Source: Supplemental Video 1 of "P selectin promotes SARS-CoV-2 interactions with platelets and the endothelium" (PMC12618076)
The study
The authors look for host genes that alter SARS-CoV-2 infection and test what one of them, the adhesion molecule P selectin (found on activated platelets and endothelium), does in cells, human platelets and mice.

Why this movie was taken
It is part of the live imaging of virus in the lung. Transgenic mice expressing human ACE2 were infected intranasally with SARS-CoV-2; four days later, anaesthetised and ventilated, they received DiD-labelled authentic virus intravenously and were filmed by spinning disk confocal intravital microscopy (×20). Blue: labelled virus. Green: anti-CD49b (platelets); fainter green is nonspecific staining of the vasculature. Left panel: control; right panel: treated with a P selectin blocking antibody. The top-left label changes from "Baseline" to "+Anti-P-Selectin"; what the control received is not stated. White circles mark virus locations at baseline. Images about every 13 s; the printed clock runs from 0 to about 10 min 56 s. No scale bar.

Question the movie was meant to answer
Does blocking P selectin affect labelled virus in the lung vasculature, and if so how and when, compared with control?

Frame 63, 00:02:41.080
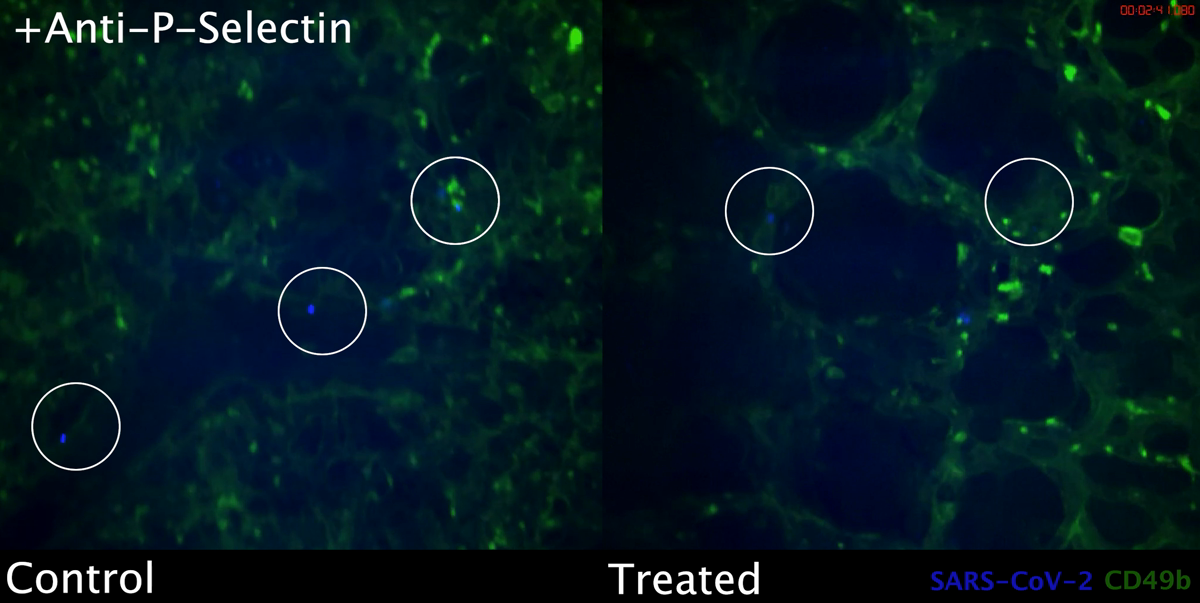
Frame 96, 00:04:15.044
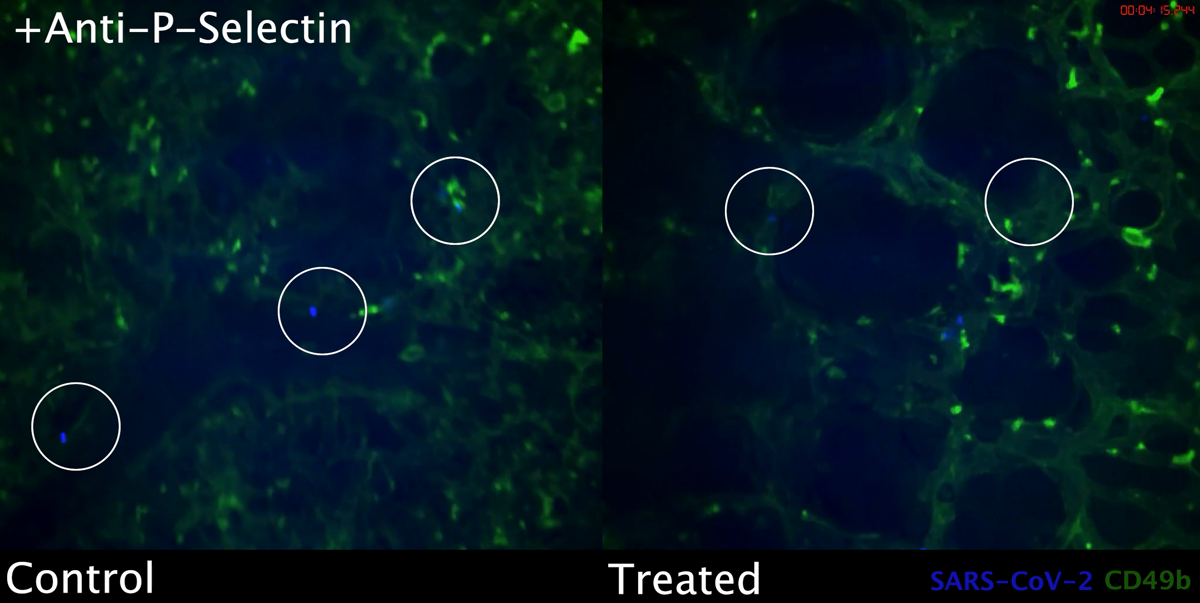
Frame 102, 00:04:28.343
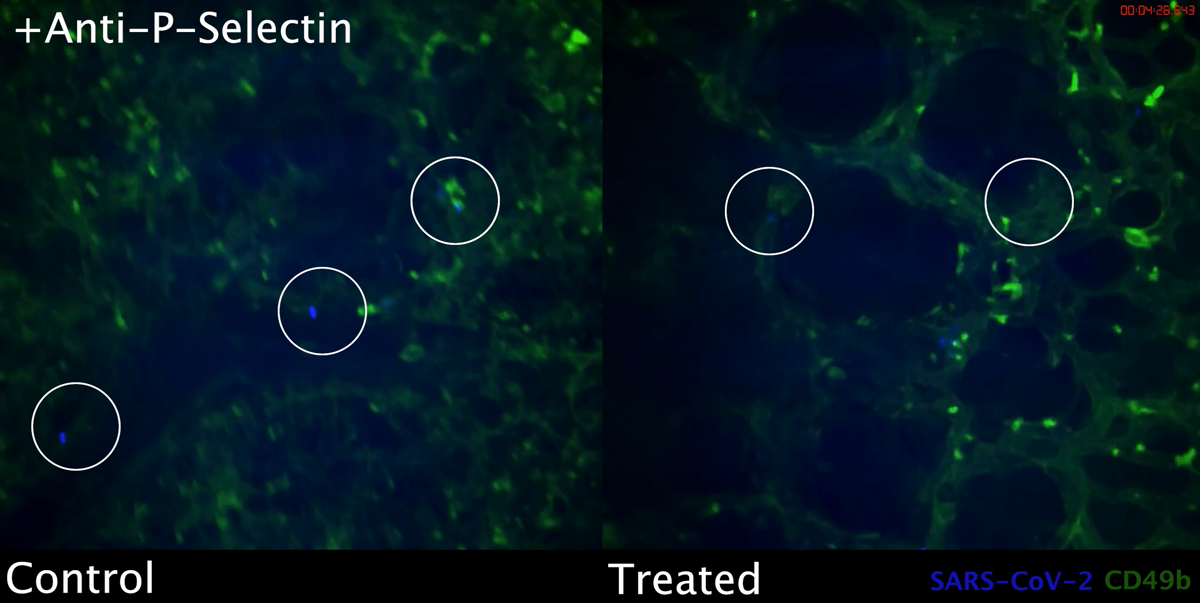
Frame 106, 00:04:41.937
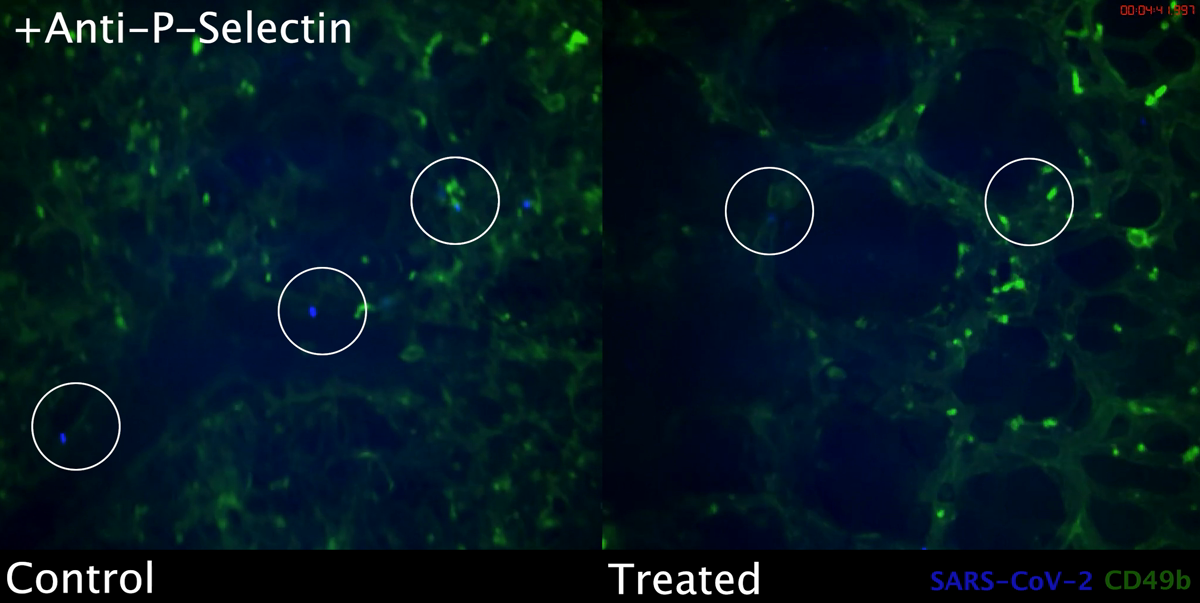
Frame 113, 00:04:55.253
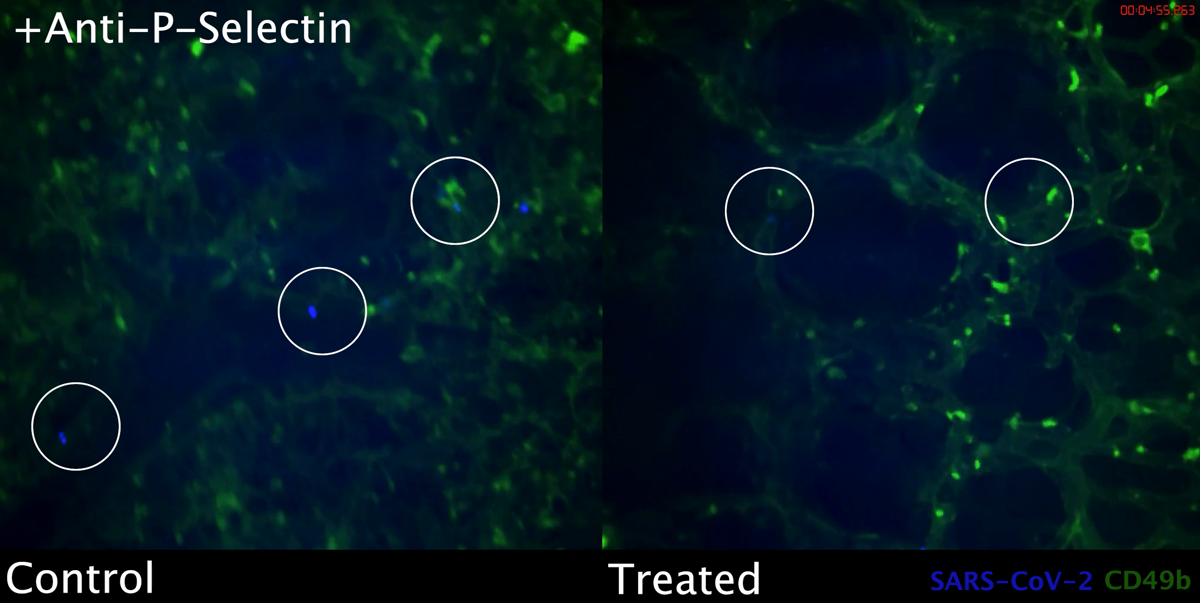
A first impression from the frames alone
Displaced virus may travel as a two-lobed unit, as if on one unlabelled cell. Frames: just before it leaves, the main deposit is two groups on a slanting axis (2:27). The virus that reappears farther along is compact at first. From about 3:21 to 4:15 it opens into two groups with roughly similar spacing and slant, drifts slowly with them kept together, closes up by 4:28 and is gone by 4:41. At baseline the deposit had already changed from compact to several pieces to a short rod without leaving. Knowledge: P selectin holds leukocytes through PSGL-1, and blocking it can free weakly held leukocytes. Inference: virus may sit on or in a deforming leukocyte, so the antibody could release the carrier cell rather than break a virus-P selectin bond. The two readings imply different mechanisms. Spacing is judged by eye, and identity across the 2:27 to 2:41 gap is not proven.

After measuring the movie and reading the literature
Displaced virus clump moves as one cell-sized unit
In one lung of a mouse given a P selectin blocker, one clump of dye-labelled virus vanished, a similar clump appeared downstream, and its pieces spread apart and then moved in step like a single object about the size of a white blood cell, although no white blood cell was labelled or seen.

What cannot be tested comes first: leukocytes were not labelled, imaging was every 13.4 s, and there is one event, so neither the carrier's identity nor the antibody's role is shown.

What is seen. The movie holds 50 real images, each repeated five times. Of two circled treated deposits, one is displaced; the other fades in place; none of three circled control sites does this. The displaced deposit was restless at baseline, jittering up to 3 um and changing form, unlike static control deposits. At 2:27 it is two groups 8.6 um apart; at 2:41 the site is empty and a compact deposit lies about 56 um away (scale estimated from Fig 6D). That is the only bright arrival in this panel in 49 intervals, so the two are probably one object. The new deposit opens about a nearly fixed midpoint to 9.4 um by 3:48, jumps together, then creeps in tandem until gone at 4:41. The step test gives 1 of 120 orderings, and 1 of 24 without the largest jump; the opening phase alone is not significant. Neighbouring platelets do not share the jump. Two details of the first reading fail: it was not a fixed pair from 3:21, and it did not close by 4:28.

What it may mean. Several puncta within about 12 um, moving as a unit at 0.13 um/s outside the jump, suit virus or dye on or in a leukocyte. I put that at 45%. Against it, no leukocyte shadow is visible, though bleed-through could hide one; the slant matches the direction of travel, as a stretched strand's would; and signal is not conserved. The 53-58 interval also has the largest image change in the movie and dims the second deposit, so brightness there may partly reflect focus. A compact control spot also creeps, 22 um in six minutes: movement does not need the antibody.

In print. The source paper reports signal loss, point tracks and platelet carriage; its model shows virus on platelets and endothelium only. Bulk myeloid counts do not change significantly, which does not test carriage. The nearest paper opened shows neutrophils carrying E. coli arresting in lung microvessels; neutrophils and monocytes bind spike. If right, this is a new case of a known kind. Its use is a caution: signal leaving a circle need not mean a broken virus-P selectin bond. Leukocyte labels and faster imaging would decide.

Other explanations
1. Loose virus or dye aggregate, or virus on an unlabelled strand (fibrin, VWF, NET) stretched along the vessel: ~30%. For: many puncta, axis along travel, brightness ratio changes. Against: lobes part both up- and downstream about a fixed midpoint, then step together; one-end tethering should extend one way (inference).
2. Platelet or platelet aggregate as carrier (Fig 6C category): ~12%. For: platelets touch it at frames 63 and 103. Against: no bright CD49b under the puncta at most times; nearby platelets do not share the jump.
3. Two independent groups pushed by shared flow: ~8%. Against: step test (0.008; 0.042 without the jump); neighbouring platelets do not move with it.
4. Focus or display change: ~5% for motion, likely for some brightness. The 53-58 interval has the largest image change (2.65; next 1.97) and lowest green correlation (0.84; otherwise 0.91-0.97), and the second treated deposit loses ~3/4 of its light without moving.
5. The downstream cluster is a different object: ~10%, overlapping the others. One bright arrival in 49 intervals in each panel; small arrivals do occur.
Antibody cause: untested. The label changes at frame 56, but the deposit already moved at baseline and could have left by itself.

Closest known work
Nearest opened: PMC8089477 (passages): lung intravital imaging of i.v. E. coli; marginated neutrophils take particles directly or from endothelium, and circulating neutrophils carrying particles stop in lung microvessels. Same: particle-bearing cells arresting in lung microvessels. Differs: bacteria, labelled neutrophils, no P selectin block.
PMC12618076 (source; opened): same movie; signal loss and point tracks, no multi-lobed unit or leukocyte carrier.
PMC10954308 (opened at passages): human neutrophils, monocytes and others bind spike; i.v. spike reaches endothelium and Kupffer cells. Makes a leukocyte carrier plausible; no virus carriage in lung.
Abstract only: PMC3818079 (chemerin15 detaches adherent leukocytes), PMC10906226 (neutrophil-platelet aggregates in influenza lung), PMC12087298 (PKH26 dye particles mimic labelled vesicles; caution for DiD).
Left as new, if right: one labelled-virus deposit moving as a cell-sized unit near the time of P selectin blockade. The carrier is not identified.

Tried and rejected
Leukocyte shadow in green: none found, no positive control, and blue deposits carry +4 to +11 green, so not counted for either side. Signal conservation: not met, and untestable because of saturation and dimming. Opening phase tested alone: not significant. First spot search missed deposits through wrong boxes and a strict threshold; redone over the field. Drift, uneven clock and repeated frames do not explain the motion. No second two-lobed traveller in either panel.
Against the first reading: the pair neither drifted as fixed from 3:21 nor closed by 4:28. Correction to my earlier draft: creep without the jump is 0.13 um/s, and the different-object rival is lowered from 15% to 10% after counting arrivals.

